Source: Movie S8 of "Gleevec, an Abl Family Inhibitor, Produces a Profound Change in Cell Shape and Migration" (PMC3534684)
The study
The authors treat NBT-II cells, a rat bladder carcinoma line, with Gleevec (imatinib), an inhibitor of Abl family tyrosine kinases, and test whether and how it affects cell shape, migration, adhesion to the substrate and contractile force. The cells are plated on collagen-coated substrates, where they move individually.

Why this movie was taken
It is the drug-treated half of a pair; a separate movie shows an untreated control cell. The cell was given 20 µM Gleevec; the general methods state 30 min of incubation before imaging, with the drug kept present. It expresses EGFP-paxillin, a marker of cell-substrate adhesions, imaged by TIRF microscopy (60× objective), which shows only fluorescence at or very near the cell's underside. Single panel, greyscale; contrast appears inverted, so darker should mean more EGFP-paxillin (the caption does not say this). One frame every 15 s, 21 frames; the printed clock runs from 00:00 to 05:00 (min:s). No scale bar in the frames.

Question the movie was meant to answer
Where are paxillin-containing adhesions found in a Gleevec-treated cell, what do they look like, and how do they change over time?

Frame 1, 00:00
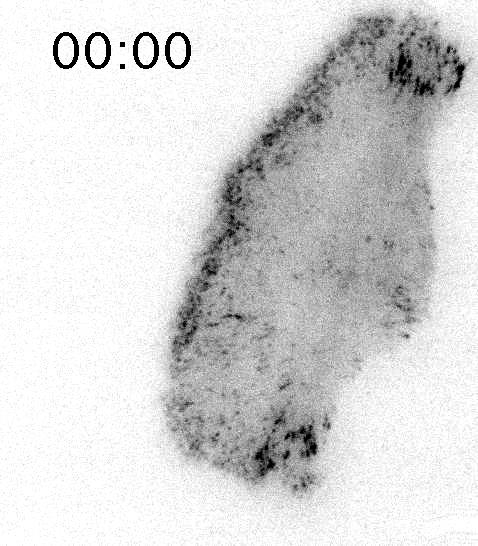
An NBT-II carcinoma cell crawls by pushing its front outward with actin polymerisation while integrins grip the collagen below. Paxillin is a scaffold recruited to the cytoplasmic side of those integrin clusters, so dark EGFP-paxillin spots mark adhesions. In migrating cells generally, small adhesions form under the advancing edge; some mature under actomyosin tension, while others disassemble, and the rear must release. Abl kinases signal through adhesion and actin regulators such as Crk and Cas, so the experiment asks how adhesions are arranged and turn over when they are inhibited. Imatinib also blocks the collagen receptor DDR1, so an effect need not come from Abl alone.

Already in drug, this cell has a polarised adhesion pattern. Small, closely packed adhesions form a narrow band along one long, smooth margin, and larger, denser clusters sit at the two ends. The opposite margin has only a few small spots, and the middle shows mostly diffuse signal, probably unbound cytoplasmic paxillin near the membrane. This resembles a crescent-shaped, keratocyte-like cell, with the banded margin as its front and the end clusters anchoring its sides. That is a guess until the cell moves, and the drug's contribution cannot be judged without the control.

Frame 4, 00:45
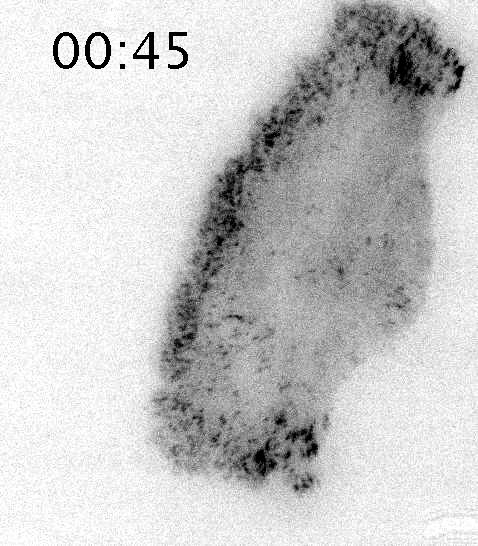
The cell is now extending its banded margin, so the earlier guess that this is the front holds. The whole long edge advances a little over 45 s, and the cell also spreads outward at its upper end, next to the existing dense cluster, until that end runs out of view. New paxillin spots appear in the freshly covered strip while several older ones stay in place behind them, so the band widens. Adhesion assembly is therefore outpacing disassembly here, probably as actin polymerisation pushes the membrane over fresh collagen and integrins engage it. Spots at the band's inner edge fade, which suggests that many adhesions are released without maturing.

The large end clusters hold position, consistent with stable anchorage at the cell's sides. At the rear, the small corner adhesions weaken and the corner draws in, about half as far as the front advances, while one adhesion further inside gains paxillin. The rear as a whole gives up at most a fifth of the area the front gains, so the cell is mainly spreading so far. Imatinib at this dose has not blocked protrusion or new adhesion formation.

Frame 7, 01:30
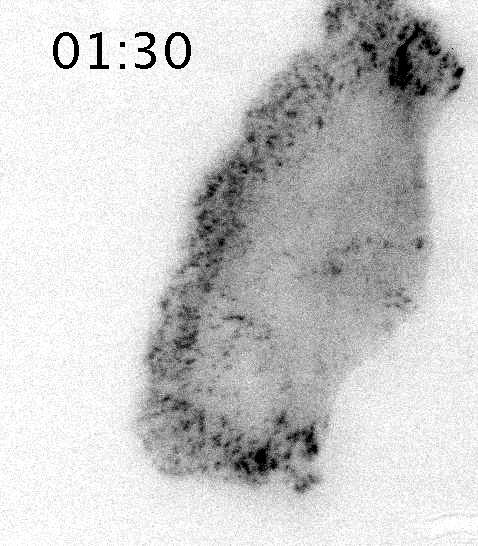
The cell keeps pushing its leading edge forward nearly everywhere, and adhesions now turn over visibly behind it. Fresh paxillin spots form in the newly covered strip. A dense clump in the upper half of the front has lost about a quarter of its paxillin signal in these 45 s and is loosening into separate spots, so some adhesions are being dismantled within a minute or so. Others persist at about the same place while the edge moves past them, as expected if integrins hold them to the collagen. The band is therefore wider but looser, and its spots stay small rather than lengthening into obvious streaks, although fine detail is a little soft across the whole cell here.

The upper end cluster gains paxillin in its densest part, possibly because it bears more load; the lower one holds. The rear corner keeps drawing in while the rest of the rear margin moves little, and the area lost there is about a quarter of what the front gains, so spreading still outpaces translocation. One rear-margin spot strengthens, showing that adhesions can still gain paxillin even at the rear.

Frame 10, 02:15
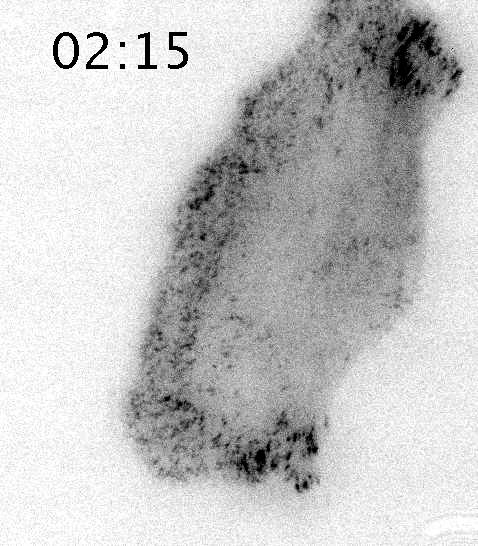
The cell shifts its body forward while still spreading: the front keeps advancing, fastest along the upper middle and at the lower front corner, and the rear goes on giving up ground, with the margin above its corner now joining in. The rear-margin adhesion that had strengthened by 01:30 fades as that edge draws in, and the larger spot inside it also disperses. Weaker anchorage probably lets contraction or membrane tension pull the rear in, although retraction could itself be dislodging these adhesions. The front still gains several times the area the rear loses.

At the front, one adhesion group shows how the band is built. Spots at the edge, already gathering by 01:30, join into a dense row by 02:00, which looks more broken by 02:15 although its paxillin signal has not yet fallen. The row stays put on the collagen while the membrane moves past it and new small spots form ahead, so assembly follows the edge rather than travelling with it.

Both end clusters persist with little net change in signal. They look more streaked at 02:15, but fine detail sharpens at both ends of the cell in the same 15 s step, so refocusing is likelier than added load.

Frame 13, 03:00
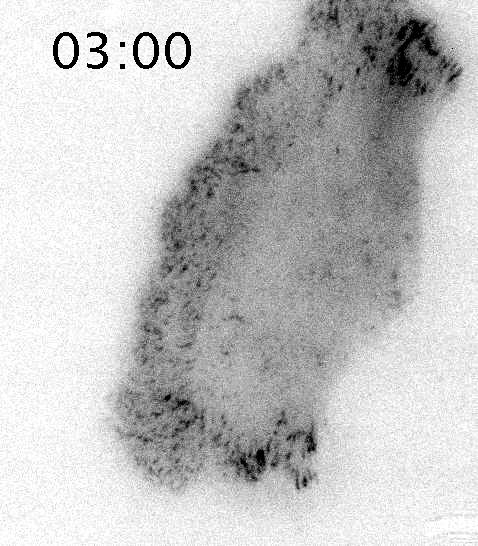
The cell keeps advancing by renewing its front adhesions, and its leading edge is evening out. The dent between two bulges in the upper half of the front fills in, with new paxillin spots appearing in the strip just covered. The dense row seen at 02:15 peaks around 02:30 and then loosens into scattered spots, losing about a tenth of its signal by 03:00. A second row, which tightens along the upper bulge by 02:30, also loosens by 03:00. Front adhesions thus gather and loosen as groups on a scale of one to two minutes. Lifetimes vary, though: a knot just inside the former dent, and several spots near the lower front corner, stay fixed on the collagen as the membrane moves on. These longer-lived adhesions probably carry traction or resist actin retrograde flow.

The rear draws in slightly, but small spots strengthen just inside its corner, so release is not complete. The diffuse signal below the upper end cluster, which has been building since about 01:15, now spreads inward; membrane settling closer to the collagen could explain this without new adhesions. Both end clusters still anchor the sides, though the lower one loses paxillin and the upper one's outermost tip begins to thin.

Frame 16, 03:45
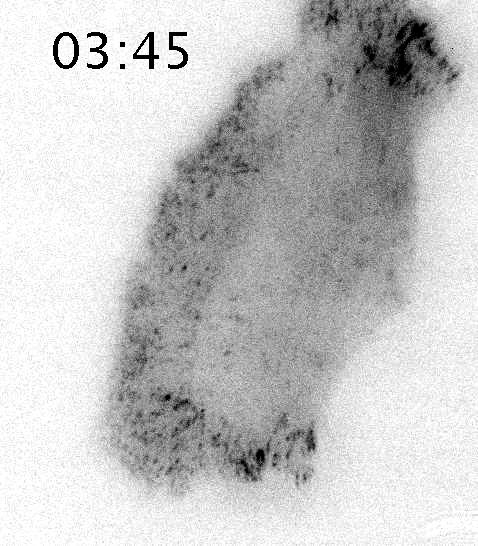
The cell keeps advancing while one stretch of its front thins out. The lower half of the leading edge gains the most ground and draws level with the lower front corner, while the uppermost stretch moves only about a third as far. The middle of the front loses paxillin and many of its distinct spots by 03:45, so disassembly may locally outpace assembly there. The paxillin signal of the upper bulge and of the lower front hardly changes. Adhesions look sharper at 03:15 and fainter at 03:45 over the whole cell, so part of the apparent thinning is loss of focus rather than biology. The knot inside the former dent and one isolated spot midway along the band still hold their places on the collagen, so persistent adhesions coexist with short-lived ones.

At the rear, the small spots inside the corner fade. The margin draws in on both sides while the corner itself moves least, so residual or paxillin-poor contacts may be tethering it. The upper end cluster gains paxillin on its inner side but loses it from its outermost tip, so this anchor is being shifted inward rather than simply reinforced. The lower cluster's outermost tips weaken too.

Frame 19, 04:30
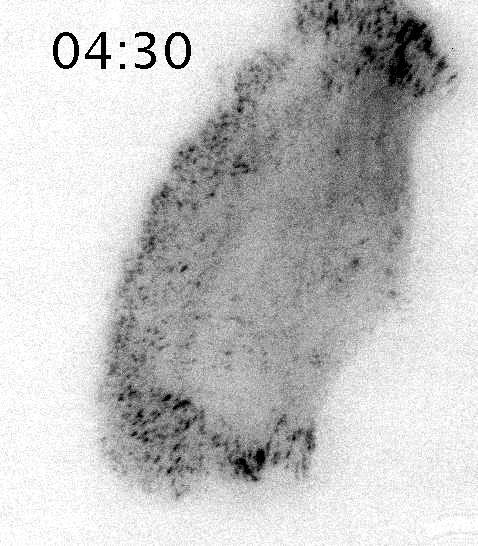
The cell again shows many distinct adhesions along its front: small paxillin spots populate the upper bulge and the margin just below it by 04:30. The paxillin signal of the middle front recovers part of what it had lost at 03:45, so assembly is probably catching up there. Spots sharpen everywhere in the cell over these frames, however, so better focus exaggerates the recovery. The lower half still advances fastest, and patches near its edge at 03:45 disperse as new spots form ahead. The knot inside the former dent and the isolated mid-band spot stay fixed on the collagen, now for minutes.

At the lower front corner, adhesions strengthen and many are now short, roughly parallel streaks, continuing an alignment that has been building for a couple of minutes. This suggests limited maturation under actomyosin tension, so the drug has not abolished it.

The rear now draws in along most of its length, including the stretch below the upper end cluster that had hardly moved, and the area it gives up reaches roughly two fifths to three fifths of what the front gains. The cell is therefore shifting from spreading toward translocation. A few paxillin spots still appear inside the rear and along its margin, possibly contacts resisting retraction. The end clusters persist, but the upper one's outermost tip keeps fading, consistent with local release.

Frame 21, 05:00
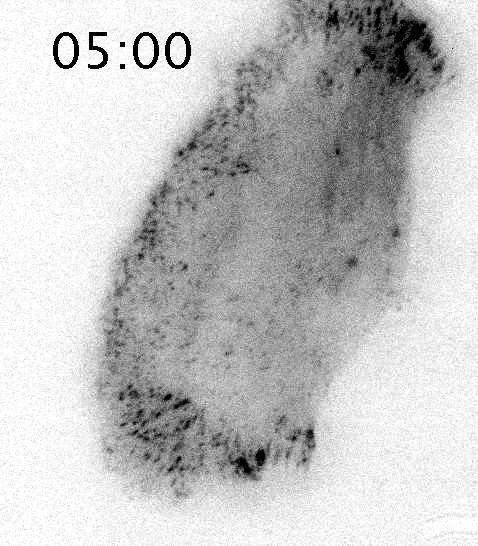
The cell ends the sequence still advancing, with its front adhesions drawn into a tighter row at the edge. Along the upper bulge and the margin below it, paxillin spots concentrate at the membrane by 05:00 while many behind them fade, so assembly stays edge-centred and the band's inner side is being dismantled. The lower half of the front keeps advancing at an undiminished pace. The knot inside the former dent and the isolated mid-band spot both persist in place, the latter for more than three minutes, so a few adhesions far outlast their neighbours.

The streaks at the lower front corner keep their places, consistent with stabilised, load-bearing contacts. The upper end cluster's outermost tip has faded and draws in while its inner side holds more paxillin than before, so this anchor is moving inward as the rear follows. The diffuse signal below it also reaches further inward, in faint lines that may follow actin bundles or ridges of close membrane contact. The rear keeps retracting, and one margin spot strengthens as a lower one fades, so this edge probably remodels its grip.

Under Gleevec, then, this cell combines rapid turnover at the front with longer-lived but shifting anchors at its ends; whether the drug alters that balance needs the control.

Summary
An NBT-II cell crawls by extending its front over collagen, forming integrin adhesions that recruit paxillin, and releasing older contacts. In drug from the first frame, this cell already has a band of small adhesions along its long front and dense clusters at its two ends. At first it mainly spreads: the front advances, new spots form in the covered strip, and only the rear corner draws in noticeably. Rear retraction is present from the start and later involves the whole rear margin, so translocation gains on spreading. Over five minutes the front still gains about three to four times the area the rear loses, and the visible footprint grows by a quarter to a third. Rows of front adhesions build over about a minute and loosen over the next, while a few spots stay fixed on the collagen for minutes. The middle of the front thins at 03:45 and partly recovers by 04:30, changes that focus exaggerates, and adhesions concentrate at the edge by 05:00. The lower front corner gradually acquires short aligned streaks. The end clusters persist as probable side anchors but are remodelled: the upper one shifts inward, and the lower one loses about a third of its signal after 02:00.

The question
In this treated cell, paxillin adhesions lie mainly along the leading margin and in dense clusters at both ends, with few at the rear or centre (00:00 onward). Front adhesions are mostly small spots that form near the advancing edge, stay put as the membrane passes, then often fade (00:00, 01:30, 03:00, 05:00). End adhesions are denser and longer-lived, and streaks are clear at the lower front corner by 04:30. The control cell in the paired movie barely advances over the same five minutes. Its adhesions sit around most of its edge, many as radial streaks, without a narrow front band. That contrast fits a drug effect on layout and protrusion, but it compares one cell with one. Lifetimes are answered only partly, given 15 s sampling, five minutes and some focus changes.

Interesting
First, adhesions at the lower front corner become progressively aligned (about 01:00 to 05:00) into short parallel streaks, while those along the front are only slightly shorter and less ordered. Tension may be concentrated at that corner. I am fairly sure of the alignment, less of its cause; traction force microscopy and low-dose blebbistatin would test it.

Second, front adhesions gather and loosen in rows (about 01:30 to 03:00), suggesting locally coordinated turnover, perhaps from protrusion-retrograde flow cycles. My confidence is moderate: the rise and fall of local signal supports it, but whole-cell focus changes affect how sharp the rows look. Faster imaging with an actin marker and a membrane TIRF reference would separate these.

Third, the upper end cluster loses paxillin from its outermost tip while gaining it on its inner side (about 02:15 to 05:00), and the lower cluster weakens. A diffuse band below the upper cluster strengthens from about 01:15 and later spreads inward. The cell may be moving its anchors inward as the rear follows, or the diffuse region may simply settle nearer the collagen. The change is clear, the meaning speculative; laser-cutting one anchor while measuring traction, plus interference reflection imaging, would help.

